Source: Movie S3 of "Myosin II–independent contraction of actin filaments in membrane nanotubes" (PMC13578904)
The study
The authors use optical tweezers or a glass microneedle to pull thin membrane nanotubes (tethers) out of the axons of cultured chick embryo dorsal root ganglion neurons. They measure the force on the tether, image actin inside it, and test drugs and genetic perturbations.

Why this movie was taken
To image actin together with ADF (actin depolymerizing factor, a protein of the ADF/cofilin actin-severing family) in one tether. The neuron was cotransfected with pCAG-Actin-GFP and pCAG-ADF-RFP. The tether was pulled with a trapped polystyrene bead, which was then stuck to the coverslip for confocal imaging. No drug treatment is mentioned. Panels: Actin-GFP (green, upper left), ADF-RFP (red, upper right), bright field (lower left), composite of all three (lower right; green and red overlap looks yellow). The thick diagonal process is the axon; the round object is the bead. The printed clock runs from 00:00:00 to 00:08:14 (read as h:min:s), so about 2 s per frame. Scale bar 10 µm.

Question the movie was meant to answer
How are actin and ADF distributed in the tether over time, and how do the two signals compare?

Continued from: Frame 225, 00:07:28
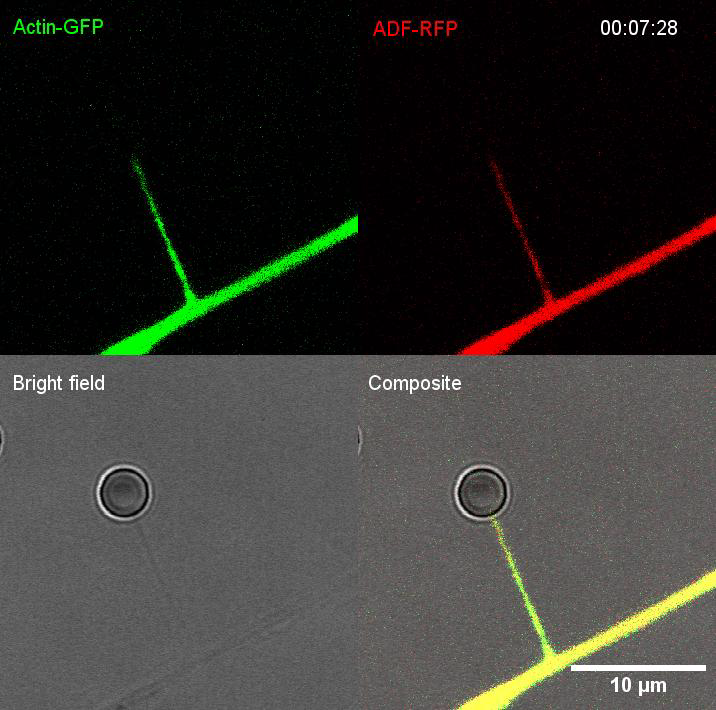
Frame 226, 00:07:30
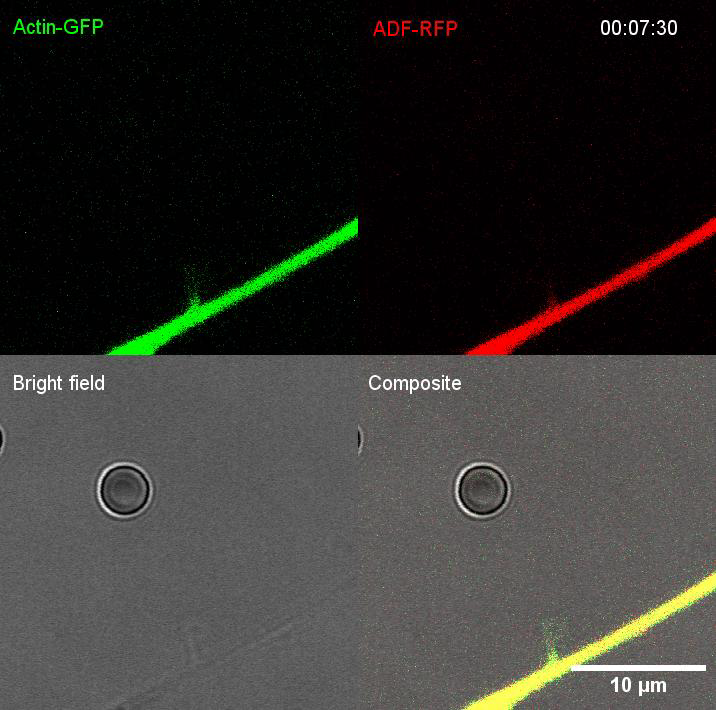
The tether lets go at or near the bead and recoils. In the previous frame it spanned about 11.5 µm. Two seconds later only a diffuse stub about 3 µm long remains on the axon, with no visible actin or membrane remnant on the bead. This retraction, at more than 4 µm/s on average, is far too fast for actin flow or ordinary filament turnover, so membrane tension most likely pulled the freed tube back.

Both ends confirm that the tether was still pulling. The axon near the junction springs about half a micrometre farther from the bead, more than axon farther along, and straightens a little more; the bead shifts by less than 0.2 µm the other way. Some load had therefore been rebuilt or kept since the partial recoil at 4:44.

The stub is visible in bright field as a broad outline, so the loss is not a focus effect. It has left the old pulling axis and probably is a folded loop or swelling of slack membrane. Actin-GFP and ADF-RFP are both thin in it and strongest at its base, with ADF the weaker, as in the intact tether. Adhesion failure at the bead seems likelier than ADF action, since neither reporter showed a local change there beforehand, but the moment of release falls between frames.

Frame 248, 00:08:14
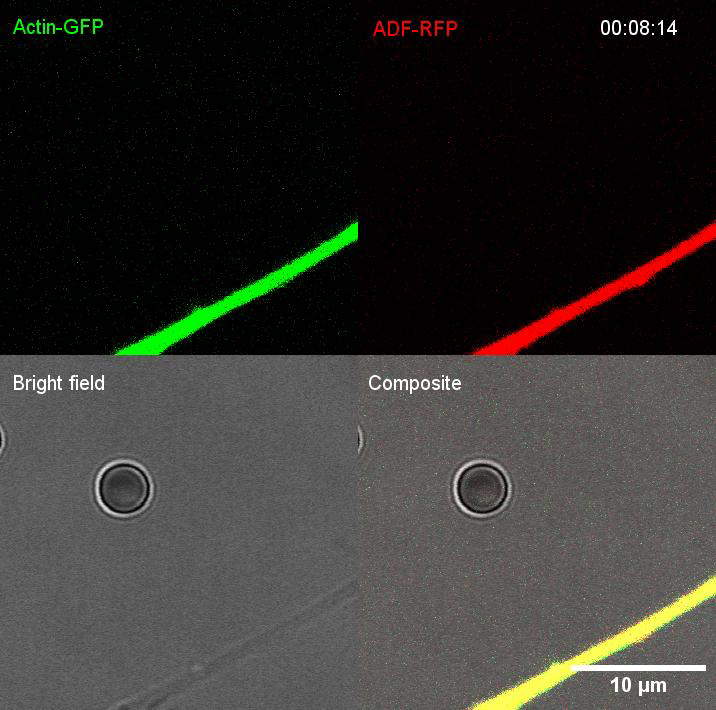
The freed tether crumples into a small body and is almost completely reabsorbed, in a phase much slower than the first recoil. In bright field the stub is an open outline about 2 µm across at 7:32, closes up by about 7:42 and becomes a compact, round, refractile body that settles onto the axon by 8:14. Actin-GFP shrinks with it, from about 3 µm to a faint mound under 2 µm by 7:34, and is only a slight bump at the end.

Membrane tension probably drives this return, but a bare lipid tube should be pulled in within seconds. The slow tail suggests either residual filaments resisting uptake, or loose membrane that rounded up into a bleb and had to flatten or flow back. The bright-field sequence favours a rounded membrane body as at least part of the answer; it holds little actin.

ADF-RFP shows no distinct accumulation as the remnant disappears, so ADF severing is neither shown nor excluded. The axon, meanwhile, drifts about 0.5 to 0.7 µm farther from the bead's position, a slow continuation of its recoil now that nothing pulls on it. It stays intact, and no new protrusion forms there.

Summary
A membrane tether pulled from an axon fills with actin that repeatedly gathers into temporary clusters, mostly moves toward the axon, and pulls on it. At 0:00 Actin-GFP already ran from axon to bead, with ADF-RFP fainter. A mid-tether cluster drifted inward (0:12 to 0:30), stepped outward (0:34 to 0:42) and faded by about 1:08. Patches then built up in place near the bead (1:04 to 1:56, and from 2:14). From 2:40 the second ran inward together with a mid-tether cluster. From 2:48 to about 4:10 the tether shortened by about 2.3 µm and bent the axon toward the bead. At 4:44 the axon sprang straight within 2 s and the tether lengthened by 1.3 µm. One cluster then moved inward and faded by 5:18; a successor followed, at about 3 µm/min, to about 2 µm from the axon, and was lost by about 7:00. At 7:30 the tether released at or near the bead, recoiled and was nearly reabsorbed by 8:14. Clusters could be filament bundles, coiled or buckled actin, or swellings.

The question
Largely answered for distribution, not for severing. Actin and ADF occupy the whole tether, and almost every actin cluster is also an ADF cluster that moves with it, including the mid-tether one at 2:48 to 3:06. Their shares differ. Actin-GFP is the stronger, more continuous signal. ADF is relatively low in young clusters, notably the bead-end patch at 1:16 to 1:50, and gains on actin over tens of seconds (0:06 to 0:26; 2:14 to 2:42; 5:28 to 6:10), which fits binding to ageing filaments. The clusters nearest the axon were the most ADF-rich. ADF coexisted with actin for up to about two minutes without dispersing it, and no ADF rise directly triggers a loss. Actin saturation exaggerates the later ratios. Focus changes, possible spillover between reporters and the lack of a volume marker also limit this, and it is one tether.

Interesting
First, actin moved inward just before the tether shortened and bent the axon, and the sudden straightening at 4:44 lengthened only the bead-side half, thinning both reporters there. A contractile or coiling actin bundle that slipped or broke near the bead would explain this. The bend and recoil are clear; the cause is a guess. In other cells, actin-filled tethers coil, shorten and pull (PMC8960877), and in another movie of this study tether actin looks visibly buckled. Measuring force in a trap while imaging actin, with and without myosin II inhibition, would test this.

Second, clusters move inward at about 1.5 to 6 µm/min, and one stepped outward briefly. I am confident of the inward motion, since both reporters give the same speeds. Photoactivated actin plus a membrane dye would separate filament transport, reassembly and swellings.

Third, ADF-rich actin persists. Cofilin-saturated filaments can be stable in filopodia (PMC9068697), so ADF here may mark, and perhaps soften, old filaments before removing them. An ADF mutant unable to bind filaments, with a soluble marker as control, would test this.

